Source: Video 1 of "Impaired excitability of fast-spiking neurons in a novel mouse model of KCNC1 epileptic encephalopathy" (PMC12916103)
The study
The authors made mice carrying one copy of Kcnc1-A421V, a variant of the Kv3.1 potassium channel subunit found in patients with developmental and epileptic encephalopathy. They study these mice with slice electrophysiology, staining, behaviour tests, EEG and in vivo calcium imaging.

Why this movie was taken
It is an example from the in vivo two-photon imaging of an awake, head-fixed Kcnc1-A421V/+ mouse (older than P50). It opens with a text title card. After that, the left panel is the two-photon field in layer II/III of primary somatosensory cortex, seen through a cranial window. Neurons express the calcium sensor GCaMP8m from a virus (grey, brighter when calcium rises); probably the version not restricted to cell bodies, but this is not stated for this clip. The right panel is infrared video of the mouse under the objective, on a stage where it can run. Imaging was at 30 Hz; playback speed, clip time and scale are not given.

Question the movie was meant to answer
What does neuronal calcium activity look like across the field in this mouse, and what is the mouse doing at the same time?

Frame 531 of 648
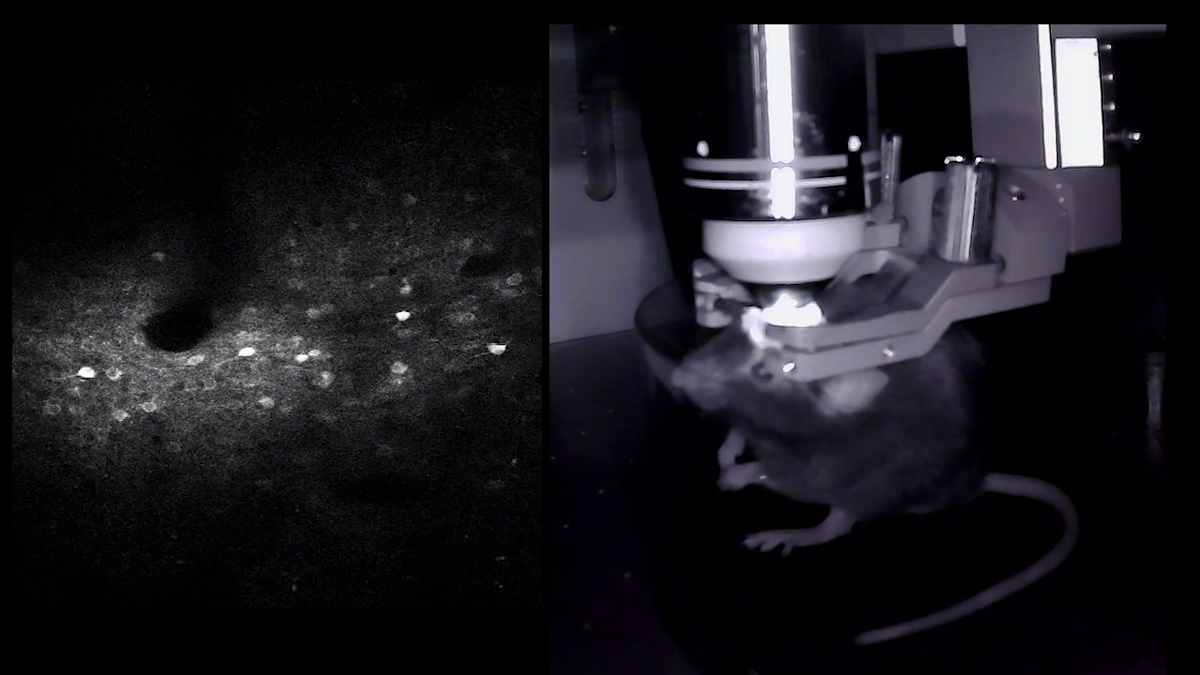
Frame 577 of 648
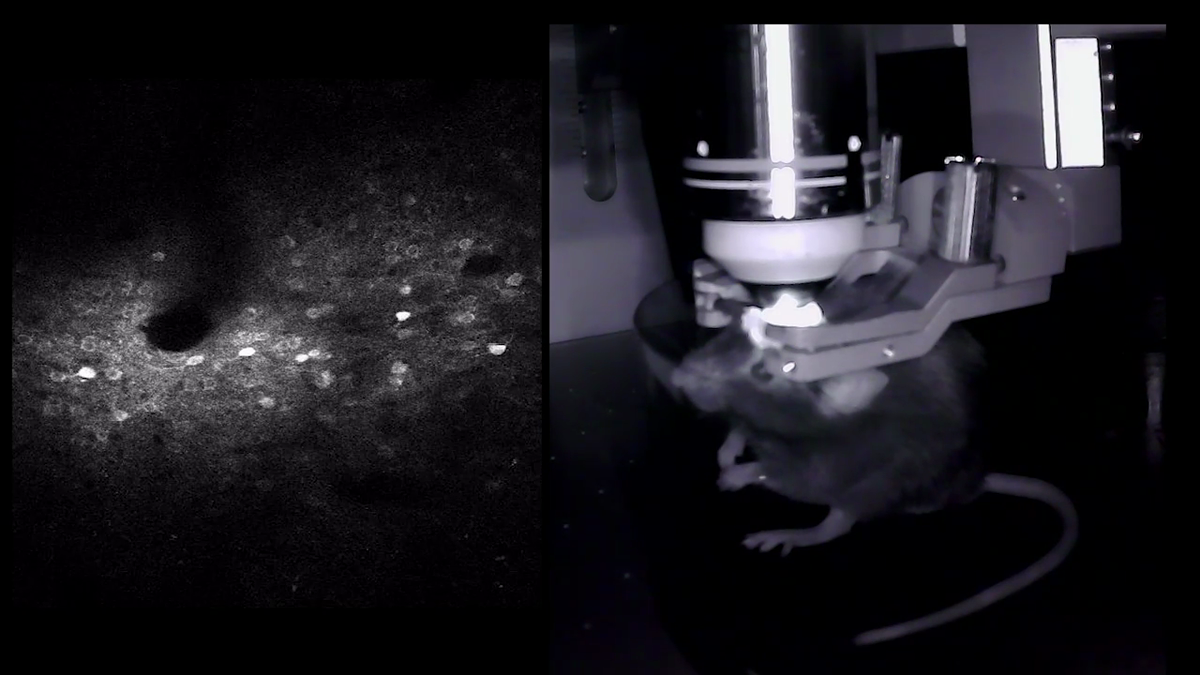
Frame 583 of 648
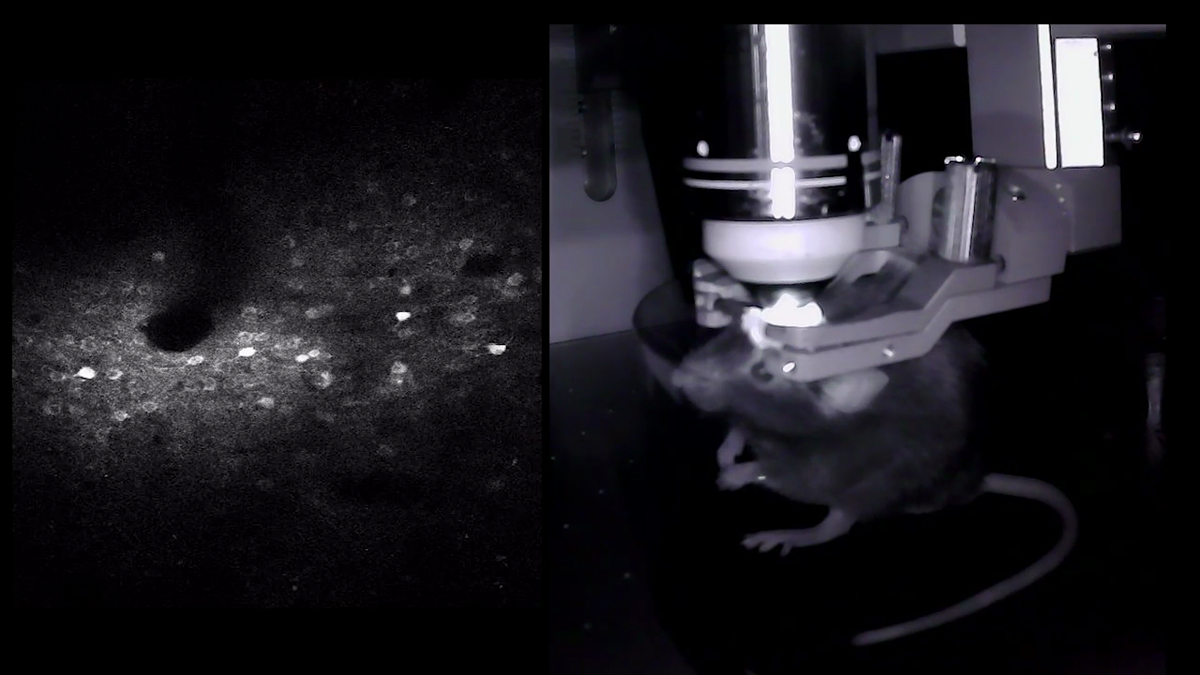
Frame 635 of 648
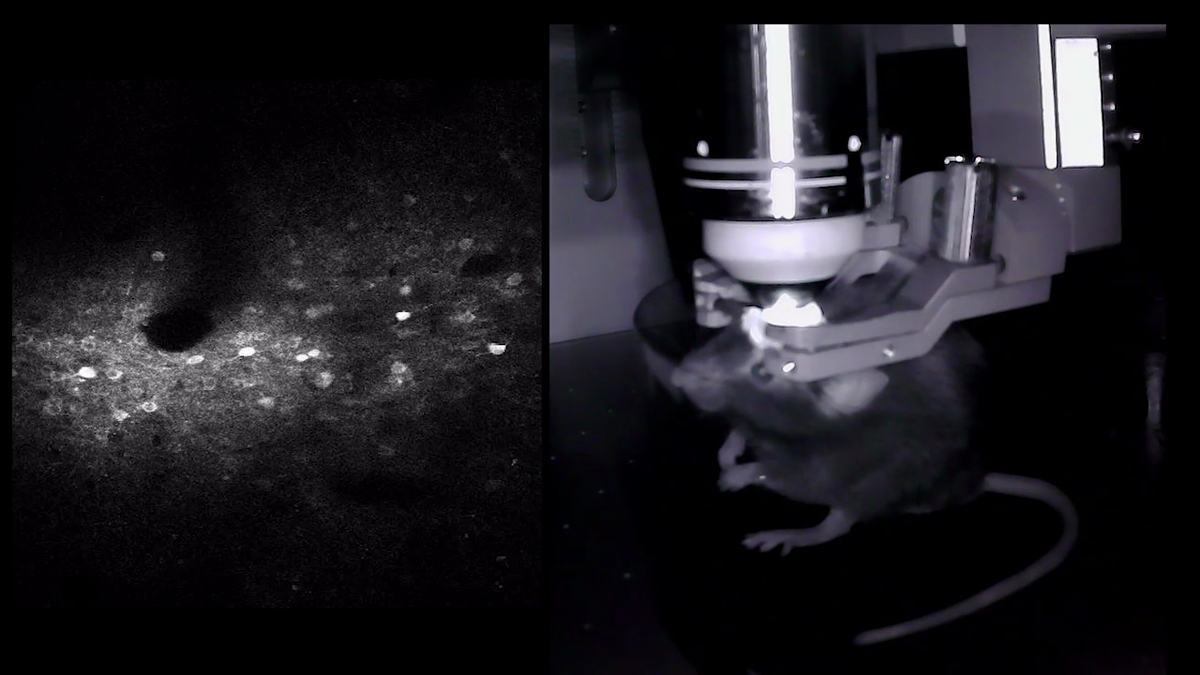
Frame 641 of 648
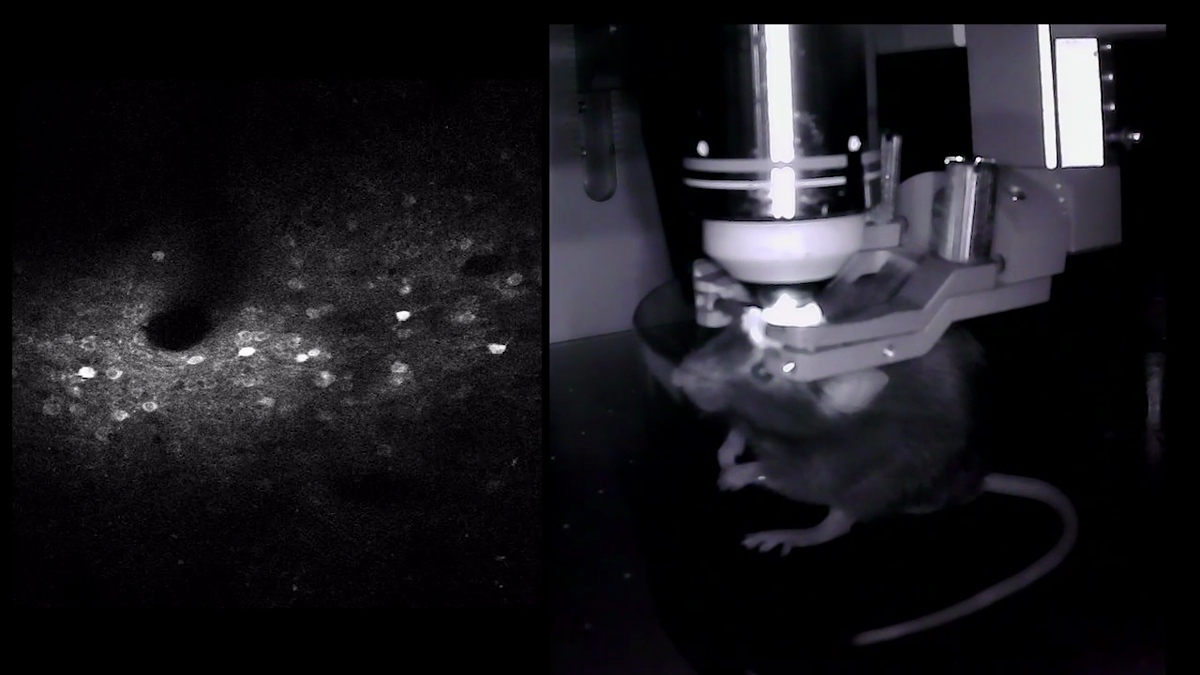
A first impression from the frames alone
A weak, movement-free pulse preferentially re-engages neurons from the discharge. Seen: at 577 neuropil rises by about a sixth and about a fifth of monitored cell-body positions brighten; 13 of those 19 were also active in the discharge. Most of the neuropil rise is gone by 583, with no visible jerk. Inference: a strongly connected or easily driven subset may join every synchronous event, making this a small, subthreshold version of the discharge. Alternatively, these cells may simply carry more sensor, share sensory or arousal input, or overlap by chance because many cells joined the discharge.

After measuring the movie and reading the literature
One local pulse reuses some discharge neurons
After an epileptic discharge in one mutant mouse, one of six small calcium pulses switched on neurons that had also joined the discharge more often than expected (17 of 27 cells), clearly so only in the upper part of the field, and its cause is untested.

The claim needs three tests that this clip cannot supply: EEG at the pulse, wild-type recordings, and repeated discharges. Two tests that could be run count partly against it. Only 1 of 6 small post-discharge pulses reuses discharge neurons above chance, and patches without cell bodies also show some overlap.

What is seen. One large discharge nearly doubles neuropil fluorescence at 399, with a jerk. At 577 a smaller pulse lifts neuropil by 17% and is mostly gone one image later. With about 107 distinct images, the pulse's time course is barely sampled. It has no jerk, though small forelimb movements bracket it. It is strongest in the upper field (+25 to +28%, against about +10% below).

Much of the cell-body brightening is neuropil light, and raw overlap with strong discharge members is not significant (20 of 49, 15.3 expected). After subtraction 27 of 166 positions respond, and 17 of these are among 52 strong members; a shuffle matched for height in the field, brightness and contrast expects 10.6 (p=0.0035). The pattern correlation with the discharge is the highest of 97 images under every neuropil model tried.

The disc control limits this. In the upper field somata give rho 0.67 and discs 0.05, so the overlap there belongs to cells. In the lower field discs match somata, and against the late discharge pattern the soma advantage over the whole field is not significant.

What it means. The pulse is not a small copy of the discharge: the neuropil maps do not match (-0.23), while pulses at 275, 593 and 635 match in neuropil (0.73-0.78). Nor do the cells join every event. The best reading is a brief local input to the upper field that drove neurons responsive to any strong drive. An ordinary sensory or arousal input is the simplest source, but cause and mechanism are untested; pulse size did not follow visible motion. A local epileptiform event, raised excitability after the discharge, and shared neuropil structure remain possible.

The paper does not compare cells between events. It describes discharges as field-wide, mainly neuropil, and contaminating somatic signals; Fig. 8C shows small later deflections without comment. The nearest opened study found shared origins of interictal events and seizures at population scale; another found single-cell participation flexible. What is left as new is one cell-level instance in one mouse. The authors' five-minute recordings could test it.

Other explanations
1. Neuropil leakage or fine neuropil structure shared by both events: about 15%. For: discs exceed chance at 577 (14/24) and equal somata in the lower field; raw overlap weak. Against: upper-field somata 0.67 against discs 0.05; visible rings.
2. Small, local epileptiform event of the same network: about 12%. For: mutant mouse, same cells. Against: different neuropil map (-0.23), while pulse 275 before the discharge and 593 and 635 after it resemble the discharge map (0.73-0.78) without reusing its cells significantly. No EEG.
3. The discharge left its members more excitable: about 10%. For: larger fluctuations afterwards (detrended SD 0.053 against 0.034). Against: 5 of 6 later pulses do not reuse them; a single discharge.
4. Chance after selecting one event: about 5%. 577 ranks 1 of 97 images, but it was chosen after viewing; p=0.0035 times six pulses is about 0.02.
5. Gain, sensor brightness or axial motion: about 3%. Against: matched shuffles; brightest pixels barely change (1.04 against 1.19); lateral shift at most about 0.2 px; static-structure correlation 0.965 at 577, close to 503 and 567, though slightly below the pre-discharge 5th percentile (0.975) as at most later pulses; transients decay over images.

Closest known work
Nearest opened: PMC5550430 (passages), awake mouse V1 widefield imaging: interictal events and seizures start in the same place with the same profile. Same: small and large events compared. Differs: picrotoxin, population scale. Left as new: a cell-by-cell overlap, in one pulse of one Kcnc1 mouse.
PMC5955878 (passages): two-photon, stargazer; single-cell participation in seizures is not fixed. Differs: absence seizures, mostly suppression.
PMC10809036 (passages): method assigning cells to pre-ictal spikes and seizures; no membership overlap in passages read.
PMC5879108 (passages): review calling it unknown whether ictal and interictal discharges share populations; cites Wenzel 2017 (reliable recruitment) and Muldoon 2015 (variable).
PMC5551439 and PMC3587208: tried, not available, unread.
PMC13132605: search entry only.

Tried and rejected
Miniature-discharge idea (neuropil map); subset joins every event (1 of 6); soma-specific overlap over the whole field (only upper field clear); gain and brightness; registration and focus; motion as predictor. Four neuropil models, matched shuffles, disc control by field half with bootstrap, removal of top cells (rho 0.30 after dropping 20). Frame 501, a near-duplicate update, was removed. A check failed on syntax. Could not be run: EEG, pupil or whiskers, wild-type movies, repeated discharges.

